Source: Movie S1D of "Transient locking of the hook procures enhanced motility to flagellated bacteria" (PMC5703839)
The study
The authors film fluorescently labelled flagellar filaments of bacteria swimming in restrictive media (soft agar and a liquid crystal) to learn how cells move and change direction there. A flagellum has a rotary motor in the cell envelope, a short joint (the hook) and a long helical filament. The motor can turn counterclockwise (CCW) or clockwise (CW). The authors infer the direction from filament shape: the left-handed "normal" helix goes with CCW; right-handed "curly" or "semi-coiled" helices go with CW.

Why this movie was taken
It is one of five example movies (S1A-E) of single bacteria in 0.3% agar at room temperature. The strain is Salmonella EM800, which makes only one flagellum. Green is fluorescence from an Alexa Fluor maleimide dye bound to a cysteine in the filament protein FliC. The agar is not visible. One panel, wide-field fluorescence, 100x objective, about 193 frames per second; the printed clock runs 0-725 ms. No scale bar is given. A circular arrow icon at lower left is not explained in the text available; it may mark rotation direction.

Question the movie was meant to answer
How do the shape, rotation and orientation of the filament, and the position of the cell, behave over time in soft agar?

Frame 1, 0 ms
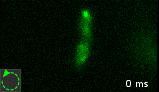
This Salmonella carries one propeller: an ion-driven rotary motor in the envelope turns a flexible hook, which turns a long helical filament built from thousands of FliC subunits. In work on swimming cells, CCW rotation keeps the filament in the left-handed normal form and usually pushes the body ahead of it. A switch to CW, promoted by phosphorylated CheY binding the motor, reverses the torque and can flip FliC packing into right-handed semi-coiled or curly forms. With no other flagella to form a bundle, this cell must change direction using that one motor, its hook and the surroundings. The unseen agar mesh adds pores and obstacles, so the experiment asks how filament shape and orientation relate to cell movement.

Now the labelled structure is extended, running from a compact bright end through a dimmer, slightly sinuous stretch to a broad, diffuse lobe. The lobe is probably the cell body, faintly stained by dye bound off target, with the filament trailing from it; an out-of-focus filament segment could look similar. The extended form fits a normal filament under CCW torque, but no helical turns are resolved, perhaps because rotation blurs them within the roughly 5 ms frame. Handedness, rotation and swimming cannot be judged yet.

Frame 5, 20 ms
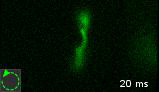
The motor is probably turning the filament: the filament's projected shape changes in every frame, while the broad lobe keeps its form and orientation. That contrast strengthens the reading of the lobe as the cell body. The near part of the filament now resolves as a narrow curve bending in toward the body's end, having passed alongside the body's flank at 15 ms. The compact bright far end has given way to a diffuse patch, as expected when a turn of a three-dimensional helix moves out of focus or sweeps during the exposure.

The filament stays extended on the same side of the body, so there is no sign of a switch to a curly or semi-coiled form. The body may have edged away from the filament by a small fraction of its length, which would fit a normal filament pushing under CCW torque, but 20 ms is too short to be sure. Wobble of the body or flexing at the hook could add to the shape changes, and handedness remains unresolved.

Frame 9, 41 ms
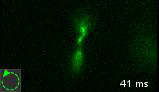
The motor probably keeps turning the filament with no change of state. The near part of the filament bows to one side at 20-25 ms, looks almost straight at 31 ms, and by 41 ms forms a bright zigzag slanting in toward the body from the opposite side. A rigid helix seen at successive phases would do this without changing its FliC packing. Swimming E. coli filaments turn at about 115 ± 28 Hz (PMC7522084), so frames about 5 ms apart may catch too few phases to show direction.

From 25 to 36 ms the far part spreads into a diffuse fan, so the distal filament is probably sweeping widely or tilting out of focus. The dim gap beside the body is too long to be the unlabelled hook, about 55 nm in other work; it is more likely defocused filament.

The body holds its orientation, and the whole structure creeps body-first by roughly 4% of its length, both ends moving the same way. That is what a trailing normal filament pushing under CCW torque would do, although the step is short and the mesh may already be slowing it.

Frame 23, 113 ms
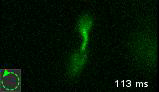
The motor probably keeps rotating one extended filament, and the cell creeps body-first by another 5% or so of the structure's length until about 70 ms, then stalls. Both ends shift together, so this is more than a change of focus, and a CCW filament pushing a body until the mesh stops it would explain it. The sharply focused stretch of filament lies mid-structure at 41-51 ms and nearer the lobe by 67 ms. At 77-88 ms a narrow, bright line runs into the lobe itself, and at 113 ms the focused stretch is a gentle arc back at mid-structure. A rotating helix can look like this as successive parts pass through the focal plane, without FliC repacking. The sampling cannot say whether this is slow turning against the mesh or fast rotation aliased by the camera.

The narrow line shows that filament overlies part of the lobe. That does not rule out a body there: in other cells of this film series a bright filament runs along one flank of a dimmer, rod-shaped body. The lobe could still be defocused filament alone. Close contact with a body would also suit a semi-coiled form, but no clear coils are resolved. By 113 ms the lobe tilts slightly off the main axis.

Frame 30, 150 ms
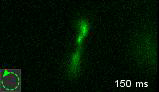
The motor probably keeps turning the filament without a change of helical form, but the turning shows no dependable rhythm. The filament's far end is diffuse at 113 ms, compact at 124 ms, diffuse again at 139 ms and compact, with a short zigzag below it, at 150 ms. That return after 26 ms is probably chance: over the first 300 ms, images this far apart resemble each other no more than images at neighbouring delays. The filament therefore passes through focus in an irregular sequence, as fast rotation sampled about every 5 ms plus slow tilting would give, and neither speed nor direction is settled.

A slower change sits on top of this: the lobe at the opposite end narrows and comes more into line with the filament. The structure is probably tilting or shifting toward the focal plane there. A lobe this changeable suggests filament overlying a body, or filament alone, rather than a rigid body by itself, though refocusing could also narrow a body's image. Neither end advances steadily, so the cell makes no clear headway here, perhaps because the mesh holds it.

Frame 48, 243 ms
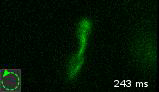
The single filament probably keeps turning: its parts move through focus in sequence while the structure shifts body-first by only a few percent of its length. The sharp stretch sits near the compact end at 165 ms, slants farther toward the lobe by 181-196 ms, and reaches through the lobe to its tip by 212-227 ms. It resembles the shift at 41-88 ms, as expected if a helical wave passes along a rotating filament, though slow tilting could also do this. In general, a wave's direction combined with handedness gives the rotation sense, but here aliasing and the unidentified motor end prevent that reading.

The far end is compact at 165 and 196 ms but diffuse at 212-227 ms, again without a regular repeat. At 243 ms a narrow line follows one edge of the hazy lobe, perhaps filament lying along a body, or simply one turn in focus beside another out of focus. No stable coils appear, so a switch of form remains unproven.

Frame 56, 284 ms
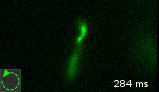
The motor probably still turns the filament, now on top of a slower tilt or wobble of the whole structure. At 243 ms the focused stretch of filament runs into the lobe. By 248-264 ms it stops near the lobe's margin, and by 284 ms only a short bright zigzag near the opposite end is sharp. This retreat reverses the shift at 165-227 ms, so that shift is weaker evidence for a helical wave running one way; rocking through the focal plane explains both, though aliased rotation could too. Faster changes continue: the far end is compact at 259 ms, diffuse at 264 ms and compact again at 269 ms.

The lobe also narrows and lines up with the filament, much as at 150 ms, when a similar zigzag appeared. A slow wobble, perhaps from counter-rotation of an off-axis body, could restore that pose, but one repeat is weak evidence. The cell still makes no clear headway, and the zigzag is too brief to show a switch to curly or semi-coiled packing.

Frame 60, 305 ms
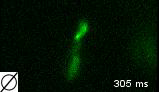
The motor may be slowing or pausing here, after turning the filament through most of the interval. The short bright zigzag at 284 ms becomes a diffuse patch with a thin tail at 290 ms, returns at 295 ms, and straightens into a slanted segment by 300 ms. That segment keeps nearly the same place and tilt at 305 ms, as a halted helix would, although aliased rotation could match two frames by chance. At 305 ms the authors' circular arrow gives way to a slashed circle, which probably marks no rotation or an undetermined direction.

In other work, flagellar motors pause briefly, often as incomplete switching events linked to CheY-P; a filament jammed in the agar mesh could also stall its motor. These frames cannot separate the two. The filament stays extended with no visible repacking into coils, and the cell makes no clear headway. Whether this precedes a reversal or a return to the same direction remains open.

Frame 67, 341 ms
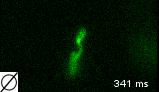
The motor appears to have nearly stopped, and the filament then begins to deform slowly. From 305 to 315 ms the filament holds almost the same slanted pose, instead of changing with every frame as before. That makes chance aliasing of fast rotation less likely than in the last note and supports a pause, in line with the slashed circle, which stays on throughout.

After about 321 ms the dim stretch sharpens into a continuous link with the lobe, and by 336-341 ms this link bows into an S-shaped bend. Over the last 10 ms the compact end draws in toward the lobe, whose far end hardly moves, so the structure shortens visibly.

Torque returning at low speed could turn the helix this way; so could buckling against the agar, or the filament tilting out of focus. Shortening with a sharper bend could also begin repacking toward a right-handed form, as CW torque causes in other work, but no full coil shows, so a reversal remains a guess.

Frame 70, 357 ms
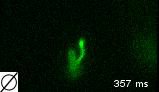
The filament is being drawn in alongside the lobe, a steady change over four frames rather than the earlier flicker of a rotating helix. The compact end moves closer to the lobe with each frame, and the S-shaped link opens into a smooth J-shaped arc that joins the lobe partway along its flank. The lobe's far end stays nearly fixed, so the filament moves relative to it while the cell gains no clear distance.

A blunt, hazy end of the lobe now stands free beside the arc. This supports a faintly stained cell body with filament beside or across it, although a defocused filament loop remains possible.

Most of the arc is sharp, so tilting out of focus alone explains the shortening less well. The motor may be applying CW torque that repacks FliC toward a semi-coiled form and winds filament around the body; hook flexing or buckling against the agar could also do this. No coils are resolved, and the slashed circle stays on, so reversal is unproven.

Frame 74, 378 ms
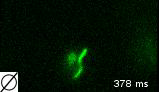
The filament is still changing shape slowly and is now drawn in beside the hazy lobe, with the motor apparently not spinning it fast. By 367 ms a continuous zigzag of filament runs through what had been the lobe's blurred far half. Its kinks stay almost in place through 378 ms, which rapid rotation would be unlikely to allow.

Part of the lobe's far half is therefore filament, either lying across a body or making up the blur itself. The rounder patch left beside the zigzag could be the body, now tilted and seen obliquely, or another filament segment out of focus.

The once-compact end keeps retreating and its hooked tip straightens, while the opposite end shifts only slightly. The in-focus filament thus shortens but keeps open waves. Slow turning or tilting could produce this, as could FliC repacking toward a right-handed form under CW torque, perhaps with filament folding back along the body. Handedness cannot be read from this projection, the slashed circle persists, and the cell makes no clear headway, so reversal remains unproven.

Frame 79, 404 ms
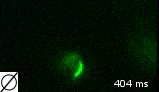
The filament is still reshaping smoothly, curling over and then apparently tilting out of the focal plane, with no sign that the motor has resumed fast spinning. The retreating end shortens and turns upright by 388 ms, meets the hazy patch by 393 ms, and leaves a single C-shaped arc at 398 ms. By 404 ms only the part near the opposite end is sharp, and the rest has become diffuse haze. That opposite end barely moves, so it may be the pivot, either at the hook or where the mesh holds the filament.

Because the patch merges with the arc and then spreads, it now looks more like defocused filament than a body, though a tilting body could also blur.

An arc with a round haze could be a helix seen nearly along its axis, so reorientation may explain much of the apparent shortening. A CW-driven change to a wider semi-coiled helix could also give this arc, but no handedness is visible and the slashed circle persists. The cell still makes no clear headway.

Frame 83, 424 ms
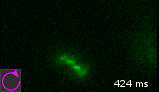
The motor has probably resumed driving the filament, which is now in a more compact form than the extended one it had before the pause. The sharp arc shortens to a slanted segment by 409 ms and a compact spot by 414 ms, then spreads into a fainter, bent patch by 419 ms. By 424 ms the filament appears as a short, narrow band with two offset bright strokes along its axis. At this frame the authors' circular arrow replaces the slashed circle, apparently pointing clockwise, though its viewing convention is unexplained.

Offset strokes in a hazy band could be the in-focus sides of successive turns, as a semi-coiled filament wrapped around an unseen body would show. In other work, CW torque produces this form, so the preceding slow folding may have been FliC repacking during reversal. The evidence for that is stronger now, but a tilted normal helix coming back toward the focal plane could look similar; handedness is not resolved. The structure reorients locally, and the cell makes no clear headway yet.

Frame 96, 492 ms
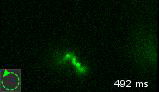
The motor probably kept driving the compact filament until about 476 ms, then changed its direction of rotation by 481 ms. From 424 to 471 ms, two or three offset bright strokes shift along a narrow, hazy band, as successive turns of a rotating helix would. The band lengthens modestly and tilts, but does not regain its earlier extended form, and it changes less from frame to frame than the extended filament did. This persistence fits semi-coiled filament around an unseen body under CW torque better than a brief tilt does, though handedness is still unresolved.

At 476-481 ms a broader, sharper S-shaped wave replaces the strokes, and by 492 ms one end bends over. At 481 ms the authors' arrow returns to the dashed, opposite-pointing one shown for the first 300 ms, so they read a return to the initial direction, presumably CCW. Reversed torque could loosen the wrap and begin returning FliC to normal packing, but reorientation into focus could also reveal this wave. The structure stays short and in place, so neither full unwrapping nor renewed swimming is visible yet.

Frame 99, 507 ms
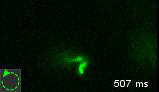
The filament is probably loosening from its compact form as the motor drives it in the new direction, with a bend travelling along it rather than fast spinning. At 492 ms the bend sits near the dimmer end. By 497-502 ms it moves along the filament as that limb lengthens and the brighter limb shortens and steepens, and by 507 ms it is a tight hook. Both ends shift much less than the bend, so the cell gains no clear distance.

A rigid rod-shaped body could not follow this angle, so the filament can no longer be wrapped tightly along one from end to end.

In other work, reversed torque starts FliC repacking near the hook, and a kinked junction between helical forms moves outward; this bend could be such a junction. Slow turning of a helix, buckling against the mesh or flexing at the hook also fit. The dashed reversed arrow persists, but handedness and the hook's position remain unresolved.

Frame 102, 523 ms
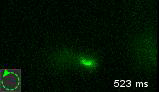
The filament is still reorganising under what is probably reversed torque, but it now does so out of the focal plane as well as within it. By 512 ms the dim limb beyond the hook-shaped bend has spread into a faint haze on the same side, where it remains through 523 ms; that part of the filament is probably tilted or sweeping out of focus. The bright limb breaks into two strokes, gathers into a rounded two-lobed patch at 518 ms, and becomes a short band by 523 ms, now roughly in line with the haze instead of sharply angled to it.

A rounded patch would fit coils seen nearly end-on while the structure swings. The haze could be filament extending from a still-coiled part as FliC returns to normal packing, but simple reorientation explains the frames too. The bend cannot be followed past 512 ms, so the travelling-junction idea gains no support. The bright part edges away from the haze, too briefly to show propulsion, and the dashed arrow is unchanged.

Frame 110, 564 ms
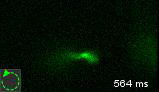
The motor has probably resumed steady, fast turning, and the filament is regaining an extended form. The slow folding gives way to a two-beat pattern: the in-focus stretch sags as a shallow trough at 538, 549 and 559 ms, and is a spot or bows the opposite way at 533, 543, 554 and 564 ms. Images two frames apart match better than neighbours, as they would if the helix made about half a turn per frame. At face value that is about 97 turns per second, within the range reported for swimming E. coli filaments (115 ± 28 Hz, PMC7522084). Half-turn sampling hides the direction, and a faster odd multiple would look the same.

From 549 ms a dim stretch links the arc to the haze, which by 564 ms tapers along nearly the same line. This supports the haze being defocused filament, possibly with a body among it. Re-extension fits FliC returning to normal packing under CCW torque, though the filament may simply be swinging back toward the focal plane. Handedness stays unresolved and the dashed arrow persists. From 533 ms the sharp tip and the far edge of the haze both shift slightly, haze first, by about 6% of the structure's length; if the haze holds the body, the filament has begun to push it.

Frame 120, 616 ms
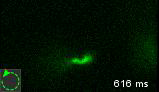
The motor probably kept turning the filament fast in the same direction, while the structure edged along with its hazy end leading. The two-beat pattern continues: the filament near the sharp tip arches at 574 and 585 ms and sags into a trough with a raised tip at 569, 580, 590 and 616 ms. Between about 600 and 611 ms the two poses become less distinct and the beat slips, so the rate is close to half a turn per frame but not locked to it, and a small change in motor speed or tilt would shift the phase. The dashed arrow is unchanged.

As the dim link sharpens between 564 and 574 ms, a longer run of filament comes into focus as gentle waves. These show no tight coils, which is compatible with normal packing under CCW torque, but handedness remains unresolved.

The raised tip withdraws toward the haze while the far edge of the haze moves out by a similar small amount, about 6% of the structure's length. Tilting alone would tend to shorten or lengthen the image, whereas a body-first drift moves both ends together. Slow propulsion is therefore the simpler reading, provided the haze contains the body.

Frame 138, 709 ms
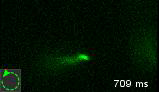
The motor probably keeps turning the filament in the post-reversal direction, while most of the filament lies tilted out of the focal plane. The sharp part shrinks from the trough at 616 ms to a compact patch by 631 ms and stays short through 678 ms. At 694 ms it broadens into a dim, shallow wave, and by 709 ms a short bright segment slants the other way, with a fainter tail running back along the haze. The half-turn alternation persists throughout: from about 642 to 704 ms the sharp part is a longer, sagging band in one frame and a compact spot in the next. The filament therefore keeps spinning near 97 turns per second, or a faster odd multiple of that, even when little of it is in focus.

A single extended filament, focused mainly at one end, explains this without new FliC repacking. That would suit normal packing under CCW torque, but no handedness is visible and the body remains unidentified.

The sharp end and the far edge of the haze shift the same way again, by about 5% of the structure's length, with the haze leading. If the body lies in the haze, the filament is still pushing it slowly; the mesh probably sets the slow pace.

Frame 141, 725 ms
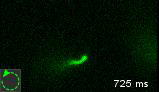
The motor is probably still turning the filament in the post-reversal direction, and the two-beat pattern is at its clearest. The in-focus end of the filament is a short, down-tilted segment at 709 ms, a shallow trough with a raised tip at 714 ms, the tilted segment again at 720 ms and a sharper trough at 725 ms. A helix making about half a turn per frame would alternate like this, which at face value means roughly 97 turns per second. The same alternation, with one slip, has run since about 538 ms, so chance is unlikely; sampling at half a turn still hides the direction, and a faster odd multiple would look the same. Wobble at the hook could contribute.

By 725 ms more of the filament near the haze is sharp, probably because it tilts toward the focal plane. The open wave suits normal packing under CCW torque, without proving handedness.

The tip draws slightly closer to the haze, while the far edge of the haze does not move measurably in so short a time. As the movie ends, the apparent stop, compaction and return to the initial direction have left the cell on a new axis, its filament spinning fast but the cell moving only slowly through the mesh.

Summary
One motor turns a hook and a FliC helix, so reversing torque can change both thrust and filament shape. From 0 to about 300 ms the filament stays extended and flickers through focus as it rotates. By 243 ms the structure has slid toward its lobed end by roughly 15% of its length, mostly in the first 60 ms, while the distant haze stays put. That fits a CCW filament pushing a body until the mesh slows it. The lobe is probably the body: other cells filmed in this series show a dim rod with a brighter filament.

Around 305-419 ms fast rotation apparently stops, and the filament shortens and curls slowly, as at 378 ms. From 424 to about 471 ms it is a compact band of offset strokes, probably semi-coiled under CW torque. At 481 ms the authors' icon returns to the one shown at the start. The filament bends (507 ms) and re-extends. From about 538 ms it alternates between two poses, and the structure drifts with its hazy end leading. By 725 ms its axis has turned roughly 65 degrees from that at 243 ms.

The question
The movie answers partly. Filament shape goes from extended (0, 243 ms) through folded (378 ms), compact (424-471 ms) and bent (507 ms) to open again (725 ms). Rotation sense rests mainly on the icons, which go from the initial direction to a slashed circle, the opposite direction, then the initial direction again; aliasing and defocus hide handedness. Orientation is clearest: the axis changes around the stop and reversal, although three-dimensional tilt is unmeasured. Position is weaker: the structure creeps lobe-first early, stays local through the reversal, then from 533 to 725 ms moves haze-first by almost a fifth of its length. If lobe and haze hold the body, both drifts are body-first, as CCW thrust predicts. A CW-associated turn in agar is supported, not proven.

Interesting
1. Fast rotation seems to stop for over 100 ms before the opposite rotation, and the filament deforms meanwhile (305-419 ms). Four other cells in the series show the slashed circle at the same step, for about 50-460 ms, and never on the way back. This suggests a regular stage of filament conversion rather than a chance jam. I am fairly sure of the slowdown, unsure whether the motor idles or turns slowly CW. Faster imaging in several agar concentrations, plus CheY mutants, would separate these.

2. A sharp bend moves along the filament between 492 and 507 ms, soon after the second icon change. Two other cells show a hooked filament within a few frames of the same change, so it may belong to unwrapping. It could be a junction between helical forms leaving the hook, or buckling. My confidence in the cause is low. Volumetric imaging, with straight-filament or polymorph-locked FliC mutants, could test it.

3. The filament alternates between two poses from about 538 ms to the end, with one slip, perhaps turning near 97 times per second (or an odd multiple). The motor thus seems to regain speed while the cell drifts only slowly, suggesting the mesh limits travel more than rotation. Confidence is moderate for the alternation, lower for the speed; kilohertz imaging with a labelled body would measure both.

